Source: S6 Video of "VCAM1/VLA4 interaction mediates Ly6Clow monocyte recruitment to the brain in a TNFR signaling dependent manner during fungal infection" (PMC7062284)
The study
The authors use intravital microscopy through a cranial window in anaesthetised mice to study how monocytes interact with brain blood vessels after intravenous infection with the fungus Cryptococcus neoformans, and which adhesion molecules are involved.

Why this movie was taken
It is part of the tests with blocking antibodies. The mouse is CX3CR1-gfp/+ CCR2-rfp/+, so cells expressing CX3CR1 are green, cells expressing CCR2 are red, and cells with both look yellow to orange. The green channel also picks up tissue autofluorescence. The mouse was infected with 20 million C. neoformans and imaged 24 h later. During imaging it received 100 µg of anti-VLA4 antibody intravenously; the exact moment is not stated. VLA4 is an adhesion molecule that binds VCAM1. Fields typically include a postcapillary venule 30–70 µm wide. Single panel, 40x water lens, 122 frames; the printed clock runs from 0 to about 3 min 30 s, about 1.7 s per frame. The length of the scale bar is not stated for this movie.

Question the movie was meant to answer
Does injecting anti-VLA4 antibody affect the number and behaviour of monocytes in the brain vessels, and if so, how and when?

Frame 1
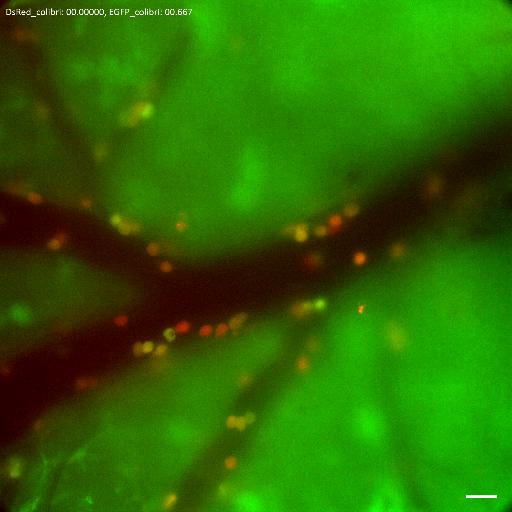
This is a brain venule with its tributaries, 24 h into a bloodstream infection with *C. neoformans*. The blood-filled lumen shows as a dark channel because it lacks the autofluorescence of the surrounding tissue. In inflamed venules generally, endothelium displays adhesion molecules such as VCAM1, and monocytes slow from the flow, roll, arrest and crawl. VLA4, the α4β1 integrin on monocytes, binds VCAM1 and can support both rolling and firm adhesion. The antibody therefore asks whether this bond is continuously needed to hold cells against shear.

At the start, the vessels already carry a heavy monocyte load. Several dozen rounded cells sit mostly along both walls of the main venule and its branches, some in rows or small clusters, while mid-lumen is nearly empty. Many carry both CCR2 and CX3CR1 reporters; others are dominated by CCR2-RFP, as expected of classical inflammatory monocytes, and a few by CX3CR1-GFP, probably patrolling monocytes. Their compact outlines suggest slow or arrested cells, since free-flowing ones would smear or be missed. One frame cannot separate rolling from arrest, and because the two channels are exposed 0.67 s apart, a moving cell could mimic two single-reporter neighbours. Thin branched GFP processes in one corner are probably microglia, outside the blood.

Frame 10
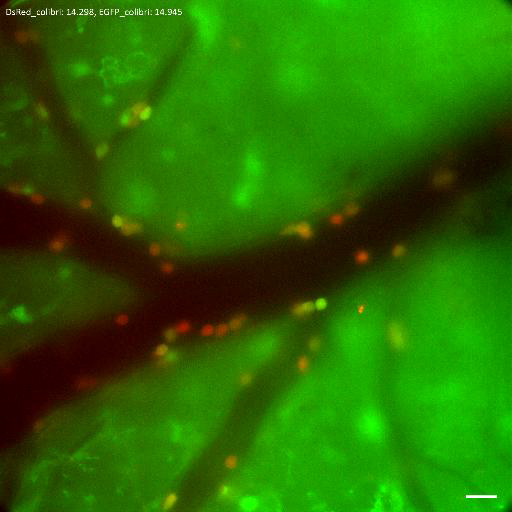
Most monocytes are firmly arrested, but a minority are losing their hold on the endothelium. Over 14 s, the row of CCR2-RFP-rich cells on the lower wall and most of their neighbours stay put against the flow, which settles the earlier question of rolling or arrest for these cells.

The losses are abrupt. A three-cell cluster in the lower tributary edges toward the main venule, then vanishes between about 3 and 5 s. After 9.5 s, a cluster on the venule's lower wall shifts along it toward the trunk, as if rolling or sliding, and is smaller by 14 s. A cell on the opposite wall also leaves. Focus shifts slightly, but nearby cells remain distinct, so these are real departures. The shared direction suggests blood drains from the tributaries into the trunk.

Probably, shear breaks the weakest bonds first, and clumped cells catch more drag. This could be early VLA4 blockade or ordinary turnover; with the injection time unknown, the movie cannot yet say.

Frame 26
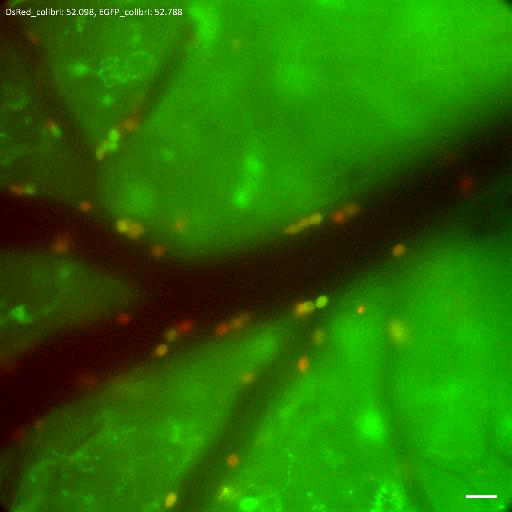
The arrest is still mostly holding, but more monocytes are being released into the flow. One cell of the CCR2-rich row on the lower wall is lost between 27 and 41 s, and one on the opposite wall by 44 s. Another lower-wall cell, arrested until 27 s, slides about two diameters downstream and is gone by 46 s. Two tributaries then let go together: at about 52 s a mixed cluster in one upper tributary slides toward the trunk and breaks up, while a dual-reporter cell creeping in the neighbouring one also slides off. Such synchrony hints at a brief rise in flow as well as failing bonds.

Blurred cells cross mid-lumen in a burst at 41–49 s and are sparse by 52 s. They travel in the same direction as the sliding cells, probably rolling on an out-of-focus wall or moving in slow flow.

The upper-wall cluster has been drawn out into a file: its leading cell moves downstream while its tail stays. Its total RFP signal does not rise, so shear has probably stretched it, without new arrivals. The clock skips about 12 s after 27 s, following a focus shift, perhaps for the injection, but that is a guess. A modest VLA4 effect is possible but unproven.

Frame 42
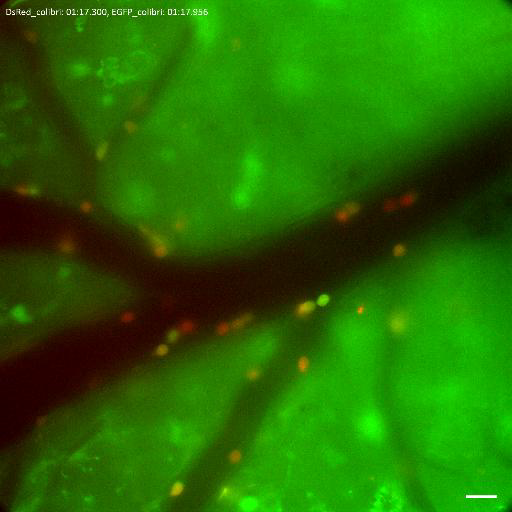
The endothelium is now losing monocytes in groups, mostly from the upper wall and tributaries. By about 54 s, most of the mixed cluster in the upper tributary and the dual-reporter cell sliding in the next one have gone, leaving one dual-reporter straggler; a cell at the mouth of the lower tributary goes by 57 s. The upper-wall file holds until 58.5 s, when a blurred cell passes beside it, and is gone 1.5 s later. The file may have been knocked loose, or its last bonds may simply have failed together.

Between 65 and 70 s, the cluster just past the upstream junction slides downstream and strings out behind an arrested neighbour, where it stays to 77 s, suggesting some bonds or cell-cell contacts still hold.

The lower-wall row, including CCR2-rich and CX3CR1-bright cells, largely holds, while two lower-tributary cells creep slowly toward the trunk. CCR2-rich cells still pass along the walls, some slowly enough to be followed over several frames, so they are probably rolling, without visibly replacing the losses. Falling VLA4-VCAM1 binding would fit, with survivors probably held by other integrins such as LFA-1, but ordinary clump shedding remains possible.

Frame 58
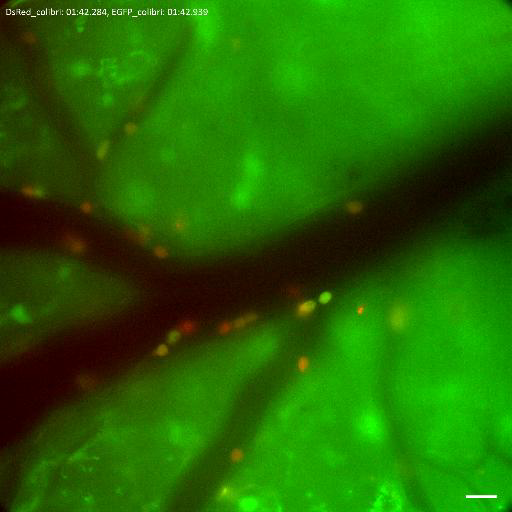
The venule is still losing monocytes faster than it holds new ones, and release now reaches both trunk walls, the upstream confluence and the lower tributary. In that tributary one cell is gone by 79 s. Another, creeping toward the trunk, covers about two cell diameters between 76 and 87 s, speeding up as it goes, and is lost by 88 s, so a weakening grip precedes release.

The strung-out cells at the upstream junction slip past their arrested neighbour by about 85 s and are gone by 90 s, so the bonds holding them were only temporary. The CCR2-rich cell where the two upstream branches meet lurches forward at 88 s and drifts away into the trunk. Between 91 and 93 s, the CCR2-rich member of an upper-wall pair detaches while its dual-reporter partner stays, and a long-arrested cell opposite also leaves. Single cells detaching shows that clump drag alone cannot explain the losses.

CCR2-rich cells still travel down the trunk without settling there. Continued loss with little recapture fits VLA4 blockade. The lower-wall row barely changes, so its cells probably have other bonds, antibody-resistant engaged VLA4, or lower local shear.

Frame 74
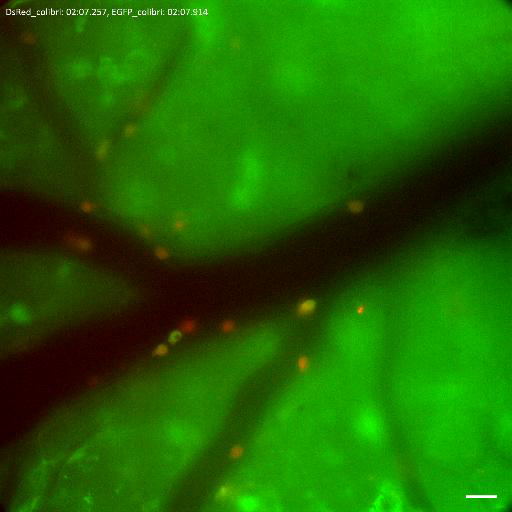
The monocytes of the lower-wall row, which had seemed resistant, are now letting go too, so their holding out was at least partly a delay. The CX3CR1-bright cell at the mouth of the lower tributary detaches first, between about 105 and 107 s, after edging slowly downstream, leaving its dual-reporter neighbour in place. An upper-wall cell on the upstream branch is lost between about 115 and 119 s. An elongated dual-reporter pair then slides about half a cell diameter along the wall from about 110 s and leaves the row between 121 and 123 s. A blurred cell disappears from beside the small side vessel in the same step, so a brief flow change could have helped both.

Loss of both CX3CR1-bright and dual-reporter cells suggests release is not confined to one monocyte subset. The slow slide before each of these row releases suggests that bonds fail progressively, with the remaining ones dragged along until too few are left.

Passing cells have become rare, and none visibly settles. Gradual VLA4 blockade, with shear removing cells as bonds fail to re-form, fits increasingly well. The remaining cells probably have additional bonds; without a control antibody, spontaneous turnover cannot be excluded.

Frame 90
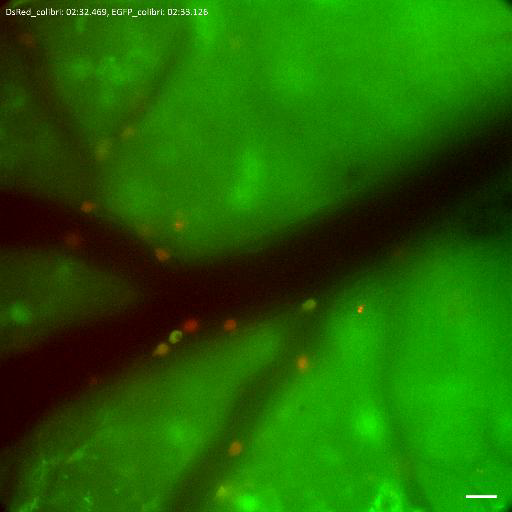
The venule is still shedding monocytes, but more slowly, partly because few remain. Between about 143 and 145 s, one of a blurred pair in the upstream branch is lost. The last cell on the trunk's downstream upper wall lets go between 146 and 148 s, after creeping about half its diameter downstream at increasing speed over the previous 11 s; a faint CCR2 signal just downstream at 148 s is probably that cell leaving.

At 151 s the CCR2 signal at the mouth of the lower tributary has moved downstream of the GFP there, and by 152 s it is gone, while a smaller CX3CR1-GFP cell stays. RFP is exposed before GFP, so one cell carried downstream would show the opposite order. The dual-reporter cell I described there was therefore two overlapping cells, and the CCR2-positive one has detached.

The remaining CCR2-rich and CX3CR1-positive cells of the lower-wall row hold, so reporter type does not simply predict survival. No cell visibly resettles, but very few pass by to be caught. This is consistent with VLA4 blockade; the holdouts probably use other integrins or sit in lower shear.

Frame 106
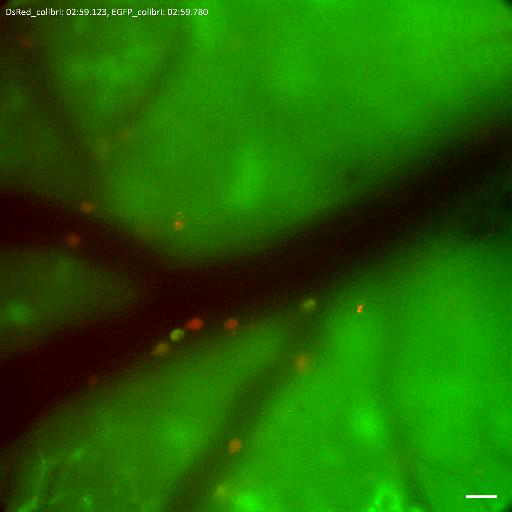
The venule has almost finished shedding monocytes: over 27 s only one clear detachment occurs, while the few passing cells still fail to lodge. The dual-reporter cell on the upper wall at the upstream junction begins to slip downstream at about 174–176 s and is gone by 178 s, with a faint CCR2 smear just downstream that is probably the cell leaving. It goes 4–5 s after a passing cell skims past. A collision could have loosened it, but failing bonds alone would suffice.

CCR2-positive cells still reach this wall, at about 166 s and from 170 s. In the later passage GFP lies downstream of RFP in each frame, as expected of a dual-reporter cell moving between exposures. Between 174 and 178 s one such cell travels along the upper wall at about 1.5 cell diameters per second, probably rolling, and moves on downstream. So contact with the wall is not abolished, but conversion to firm arrest appears impaired, consistent with VLA4 blockade.

The lower-wall row survives, although its CCR2-rich cell inches downstream by about a third of its diameter, more than its CX3CR1-bright neighbour, perhaps crawling or losing grip. Dimming in the upper tributary is mainly defocus, not demonstrable loss.

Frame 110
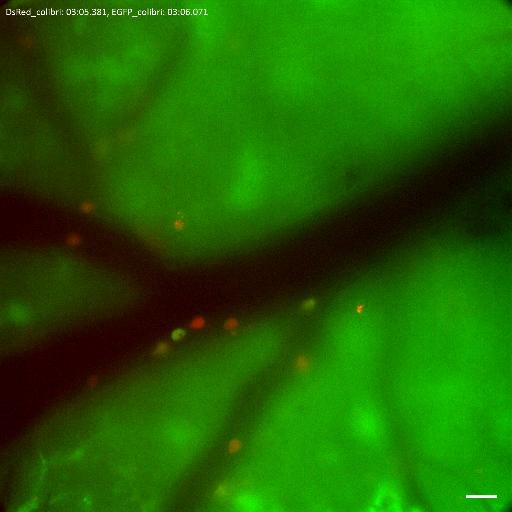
Every monocyte that could be followed in focus kept its hold on the endothelium over these 6 s, so shedding has paused and only the best-anchored cells remain. The pair in the upstream branch, the lower-wall row and the lower-tributary cells are all still in place.

The CCR2-rich cell of the row continues to creep downstream, by nearly a quarter of its diameter, at two to three times its average pace over the previous 27 s. Its CX3CR1-bright neighbour shifts about half as far and the next CCR2-positive cell not at all, so this is real movement. Its narrowed end points upstream, as expected of a cell held at the rear and dragged by flow, or of one crawling with a trailing tail. Several cells in this vessel sped up in the same way before they let go, so a weakening hold is the likelier reading, though the cell has not detached.

A faint CCR2-positive signal appears beside the upper wall at about 184 s and is a blur farther downstream by 185 s, probably a passing cell that does not arrest. This again fits impaired arrest under VLA4 blockade, but so short an interval adds little.

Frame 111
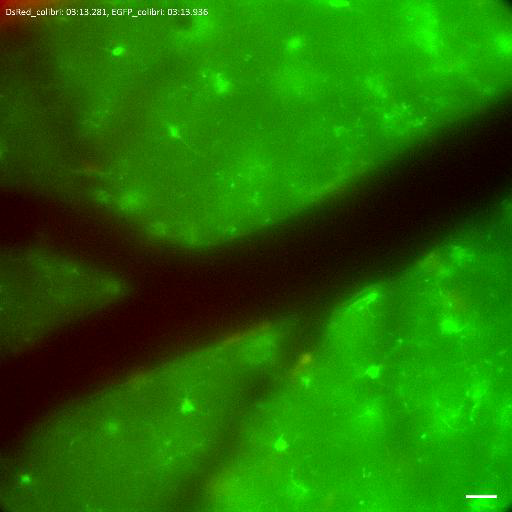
The endothelium has probably not shed the lower-wall row. The focus has moved to another depth, probably deeper, so the loss of nearly all the rounded monocytes over 8 s cannot be read as detachment. Parenchymal cells come into view across the whole tissue at once: small CX3CR1-GFP-bright bodies, some with fine processes, almost certainly microglia. This supports the earlier reading of the branched processes in the corner.

At this level the venule walls are nearly bare. Thin, weak CCR2 signals line the lower trunk wall, either flattened monocytes or blur from cells at another depth. A CCR2- and CX3CR1-positive cell remains near the mouth of the lower tributary, close to where one was held before, so it is probably the same cell. An elongated GFP-bright cell beside the downstream wall could be a perivascular macrophage, juxtavascular microglia or a patrolling monocyte.

Sparse adhesion here would fit VLA4 blockade, but this plane has no clear pre-loss count for comparison.

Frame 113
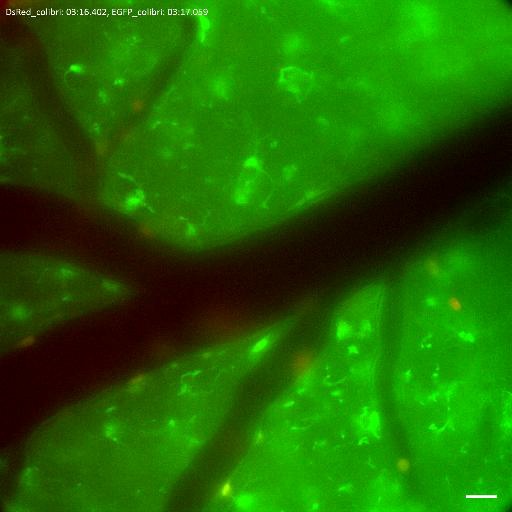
Some monocytes are still held in the venule network, and the near-bare walls of the last note mostly reflected the depth in focus. As the focus keeps moving, the tributary lumens sharpen and more cells appear within 3 s. They include CCR2-positive cells in an upper tributary, along the upstream walls and at the mouth of the lower tributary, and a dual-reporter cell in the small side vessel. This is not a burst of recapture, because parenchymal cells change everywhere at the same time.

Diffuse CCR2 signal returns along the lower trunk wall, probably from the row's out-of-focus cells, supporting its survival. A CCR2-rich cell beside the small side vessel sharpens in place, so it is stationary. It lies outside any visible lumen, but whether it sits in a capillary or has left the blood is unclear.

Microglial processes, some looped, fill the tissue. Sparse remaining adhesion still fits VLA4 blockade, but this interval shows no clear detachment or new arrest.

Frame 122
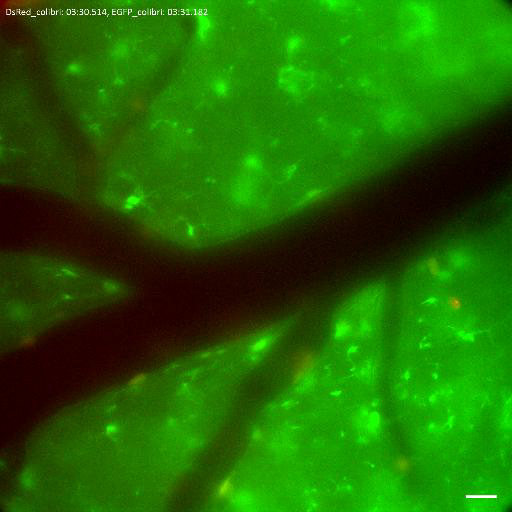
The few monocytes still visible in the venule network are firmly held: once the focus settles by about 200 s, none clearly detaches or newly arrests over the last 11 s. CCR2-positive cells on the upstream lower wall and beside the lower-tributary mouth stay in place, as do the dual-reporter cells deeper in that tributary and in the small side vessel. Their dimming comes with the focus change. The CCR2-rich cell outside any visible lumen also stays put, but its compartment remains unresolved.

The diffuse CCR2 signal along the lower trunk wall, which lay where the row's CCR2-rich cells had been, fades by 200 s as the focus shifts. Those cells had therefore probably still been attached at about 198 s; their later fate is unknown.

Overall, the in-focus sequence shows progressive monocyte loss over about three minutes with little recapture, often after a slow, accelerating creep along the wall. That fits VLA4 sustaining much of the adhesion, with holdouts probably using other bonds. Passing cells also grew rarer, so low supply may add to the lack of recapture. Unknown injection timing and no control antibody here keep causation unproven.

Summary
The venule's inflamed endothelium starts out holding dozens of monocytes (roughly 40 or more), mostly arrested along the walls against shear. Many carry both reporters. In inflamed vessels generally, VLA4–VCAM1 and other integrin bonds support this arrest. From about 3 s, a few cells and clusters let go. A burst of free cells crosses the trunk at 41–49 s. Losses then mount: tributary clusters and a wall file detach at 52–60 s, strung-out junction cells and single cells at 79–93 s, and members of the resistant lower-wall row at 105–123 s. Many creep downstream, often faster and faster, before release; others vanish within one 1.6 s step. Roughly 28 cells remain in focus at 77 s, 16 at 152 s and 12 at 185 s. Passing cells become rare after about 105 s; some still roll, but few if any establish lasting arrest. Shedding slows as few cells remain and pauses at 179–185 s. The focus then moves deeper, revealing microglia, so losses can no longer be scored. Monocytes visible at 200–210 s stay put.

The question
The movie answers this partly. Monocyte number falls by about 70% in the same focal region, as the frames at 0, 77, 152 and 185 s show. Companion movies of infected mice without anti-VLA4 are far steadier: about 80% of starting cells are still in place after 145 s in a CCR2-rfp/rfp mouse and about 90% after 75 s in an antibody-labelled wild-type mouse, against about 30% and 50% here. They differ in genotype and labelling, so they are only a rough baseline, but ordinary turnover is unlikely to explain the whole loss. Behaviour shifts from widespread arrest to creeping, detachment and passage without lasting capture. Loss is under way within the first minute and reaches most vessel walls by two minutes. It involves CCR2-rich, CX3CR1-bright and dual-reporter cells. This fits anti-VLA4 breaking or preventing bonds that hold the cells. In other inflamed brain vessels too, blocking α4 integrins reduces leukocyte rolling (PMC6700124). Since the injection time is unknown, the delay cannot be measured, and without an isotype control an injection or flow effect remains possible. Fewer passing cells could also limit recapture. The 210 s frame is at another depth and should not be counted.

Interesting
1. Accelerating creep often comes before release: a lower-tributary cell, an upper-wall cell and the lower-wall pair all slide by half to two diameters in their last 10 s or so. The row's CCR2-rich cell, still attached, creeps about 1.2 diameters over 185 s and speeds up at the end, and a lower-tributary cell about 1.4, while the row's rearmost cell barely moves. Progressive bond loss fits the acceleration. β2-integrin-dependent crawling, mainly through LFA-1, known for patrolling monocytes (PMC8485030), could explain steady creep. The movement is clear but its mechanism is uncertain. Adding anti-LFA-1 while mapping local shear with tracer beads would separate integrin use from sheltered flow.

2. Some releases are synchronous: two tributaries lose cells at about 52 s, and a row pair and a cell by the side vessel at 121–123 s. A brief rise in flow could trigger release of weakly held cells, though chance is possible. Recording blood velocity during antibody and isotype injection would test this.

3. Two small, speckled, CCR2-channel-positive bodies outside visible lumens barely move until 185 s, while nearby vessels empty. They may be extravasated monocytes, cells in capillaries or autofluorescent perivascular macrophages. Confidence in their identity is low. Spectral imaging, reporter-negative mice and CD206 with vessel labelling would distinguish these.

